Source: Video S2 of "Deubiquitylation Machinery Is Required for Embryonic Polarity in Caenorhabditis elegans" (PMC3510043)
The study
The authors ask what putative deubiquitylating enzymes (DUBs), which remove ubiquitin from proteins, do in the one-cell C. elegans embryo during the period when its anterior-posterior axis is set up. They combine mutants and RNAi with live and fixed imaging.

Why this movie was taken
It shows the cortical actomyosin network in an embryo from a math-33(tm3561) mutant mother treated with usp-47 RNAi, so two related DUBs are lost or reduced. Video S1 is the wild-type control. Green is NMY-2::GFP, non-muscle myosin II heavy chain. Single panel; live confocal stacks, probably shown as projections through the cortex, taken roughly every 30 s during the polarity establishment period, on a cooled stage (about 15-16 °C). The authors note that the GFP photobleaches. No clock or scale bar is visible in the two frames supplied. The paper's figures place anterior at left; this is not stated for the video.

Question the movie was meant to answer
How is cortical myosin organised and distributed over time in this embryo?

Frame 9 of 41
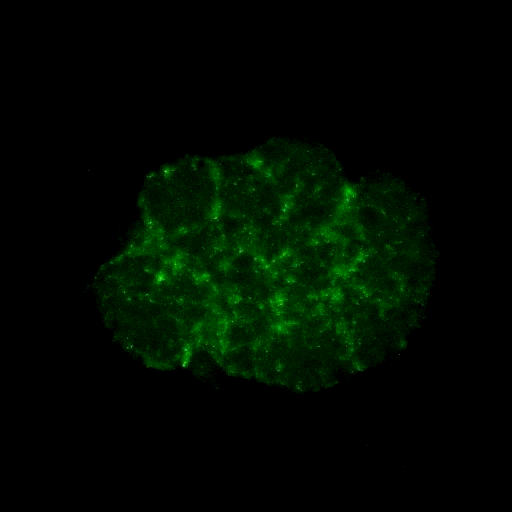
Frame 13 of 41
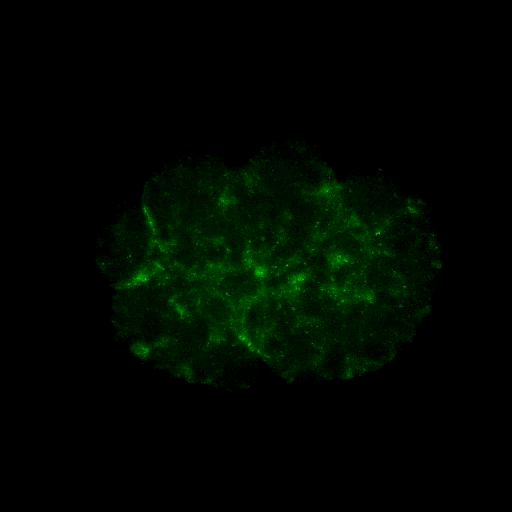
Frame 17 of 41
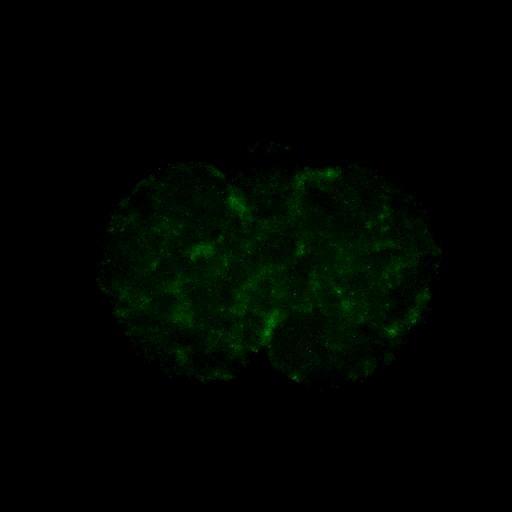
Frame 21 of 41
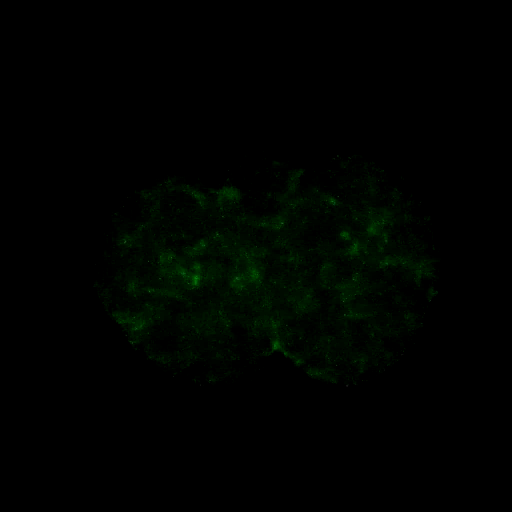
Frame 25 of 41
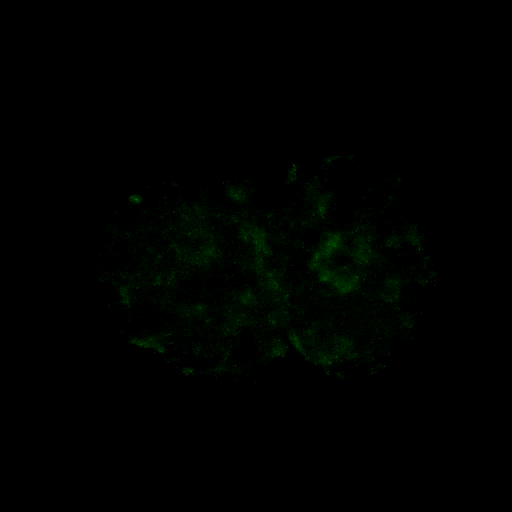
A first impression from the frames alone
The swirl may be an in-plane circulation rather than chiral counter-rotation about the long axis. The notes measured opposite sideways drift in the two halves without anterior flow and read it as possible counter-rotation surviving loss of polarity. The furrow movements add a constraint: one flank's main fold moves toward the presumed polar body and the other flank's moves away, at roughly 1% of the embryo's length per 30 s. Opposite drift in the halves plus this opposite drift at the flanks has the same sense all the way round, as in one vortex on the visible face. Pure counter-rotation about the long axis would not move flank folds axially. This fits rotation of the cortex or whole cell inside the eggshell, or a surface vortex of unbalanced active torque. It is not simple rigid rotation, because the band on the same flank nearer the presumed polar body stays almost in place. Myosin-dependent counter-rotation in wild type is established; the vortex reading here is inference.

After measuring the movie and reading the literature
Worm egg surface swirls when polarity flow fails
In one worm egg short of two deubiquitylating enzymes, the visible myosin layer drifts round in one direction for about ten minutes: the two halves slide oppositely, as in the one control egg, and the two side edges also slide oppositely along the long axis, which the control did not clearly show.

This rests on one mutant embryo, one control, one visible surface, and no internal marker. Repetition in the mutant, the opposite surface and the cause could not be tested.

The embryo lacks or is short of two related deubiquitylating enzymes, and its cortical myosin shows no net anterior flow. The first reader suggested that the visible surface circulates in the image plane rather than its two halves simply turning oppositely about the long axis.

I measured the velocity field. From frame 9 to 28 the left half drifts down and the right half up; the upper flank drifts left and the lower flank right. Both gradients exclude zero. They hold for single specks that pass a forward-backward check, and away from the central folds. All 24 ring sectors have the same tangential sense, a few within error of zero. Axial shear is positive in 16 of 20 frame pairs and negative in none. Synthetic counter-rotation passed through the tracker produces no axial shear, and an imposed one is recovered. The outline does not turn. The reader's refutation, no axial motion at the flanks, is not met.

The control changes the reading. It shows counter-rotation of the same sense, with anterior flow, so the sideways drift is probably the ordinary chiral flow described in PMC4269833. Its axial shear is mostly near zero or opposite in sign, although one speck subset was positive and an unmasked fit was weakly so. The flank shear is thus the part not clearly in the control.

Several measurements speak against one vortex. The added axial term improves image correlation only from 0.485 to 0.500. By warp fit the axial shear is already present in frames 1-8, when sideways shear is weak. Measured in separate areas, the two do not significantly co-vary. The sideways term is the larger, the reverse of what an oval vortex would give (inference). I prefer a superposition: control-sense counter-rotation plus weaker axial drift of the flanks. Torque across a myosin distribution high at mid-face might give both, but limited stack depth also dims the flanks, and folds closing in three dimensions remain a serious rival.

The paper follows myosin by kymographs along the long axis; the passages and figures examined do not report sideways, flank or rotary motion. After polarity loss, the closest result is equatorial shear in compressed par-2 RNAi embryos at cytokinesis (PMC6803361), a later stage. More embryos, both surfaces and an internal marker are needed.

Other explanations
1. Pure counter-rotation plus fold remodelling (about 35%). For: counter-rotation gives most of the fit (0.485 of 0.500); upper folds close round a shrinking bulge. Against: axial shear remains away from central folds and in the interior; tracker leakage excluded. Fold closure in 3D was not simulated.
2. Whole cell or whole cortex turning about the viewing axis inside the shell (about 7%). For: rigid rotation fits as well as counter-rotation with one parameter (0.489 v 0.485). Against: outline does not turn, shears unequal. Cortex slipping round inside a fixed outline is not excluded; no marker.
3. Stage rotation, drift or tracking error (about 3%). Against: fixed outline, synthetic tests.
4. Roll about the long axis: gives one sign of vy and no vx; excluded as sole cause.

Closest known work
Nearest opened: PMC4269833 (passages). WT zygote halves counter-rotate during polarising flow, by myosin-dependent torque across the myosin gradient. Same: sideways drift in opposite directions, same stage. Differs: one-axis theory assuming symmetry round the long axis; no flank axial flow in passages read; polarised embryos.
PMC6803361 (passages): compressed par-2 RNAi embryos at cytokinesis lose longitudinal flow and show equatorial shear. Same: opposed halves after polarity loss. Differs: later stage, load, no face-wide circulation in passages read.
PMC11194556 (passages): ring-driven whole-cell rotation at cytokinesis.
PMC13630317 (passages): polarisation model omitting chiral flow.
PMC6417861 (passages): bipolar polarity; nothing on chirality found.
PMC7394549: title and abstract only. PMC8351551: could not be opened.
Left as new: WT-sense counter-rotation kept in one embryo without net anterior flow, with an added axial shear of the flanks.

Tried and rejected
Outline rotation: rejected. Uniform drift: rejected. Tracker leakage from counter-rotation or contraction: rejected. Central folds as the only source: not supported, though 3D fold closure is untested. First WT speck fit (axial -3.75) was contaminated by a neighbouring membrane and a polar body and was replaced by a masked fit. A frame-wise correlation of the two shears of -0.60 from shared data fell to -0.34, not significant, in separate areas and is not used. True handedness is not claimed: display mirroring is unknown, so only the sense relative to the control is given.

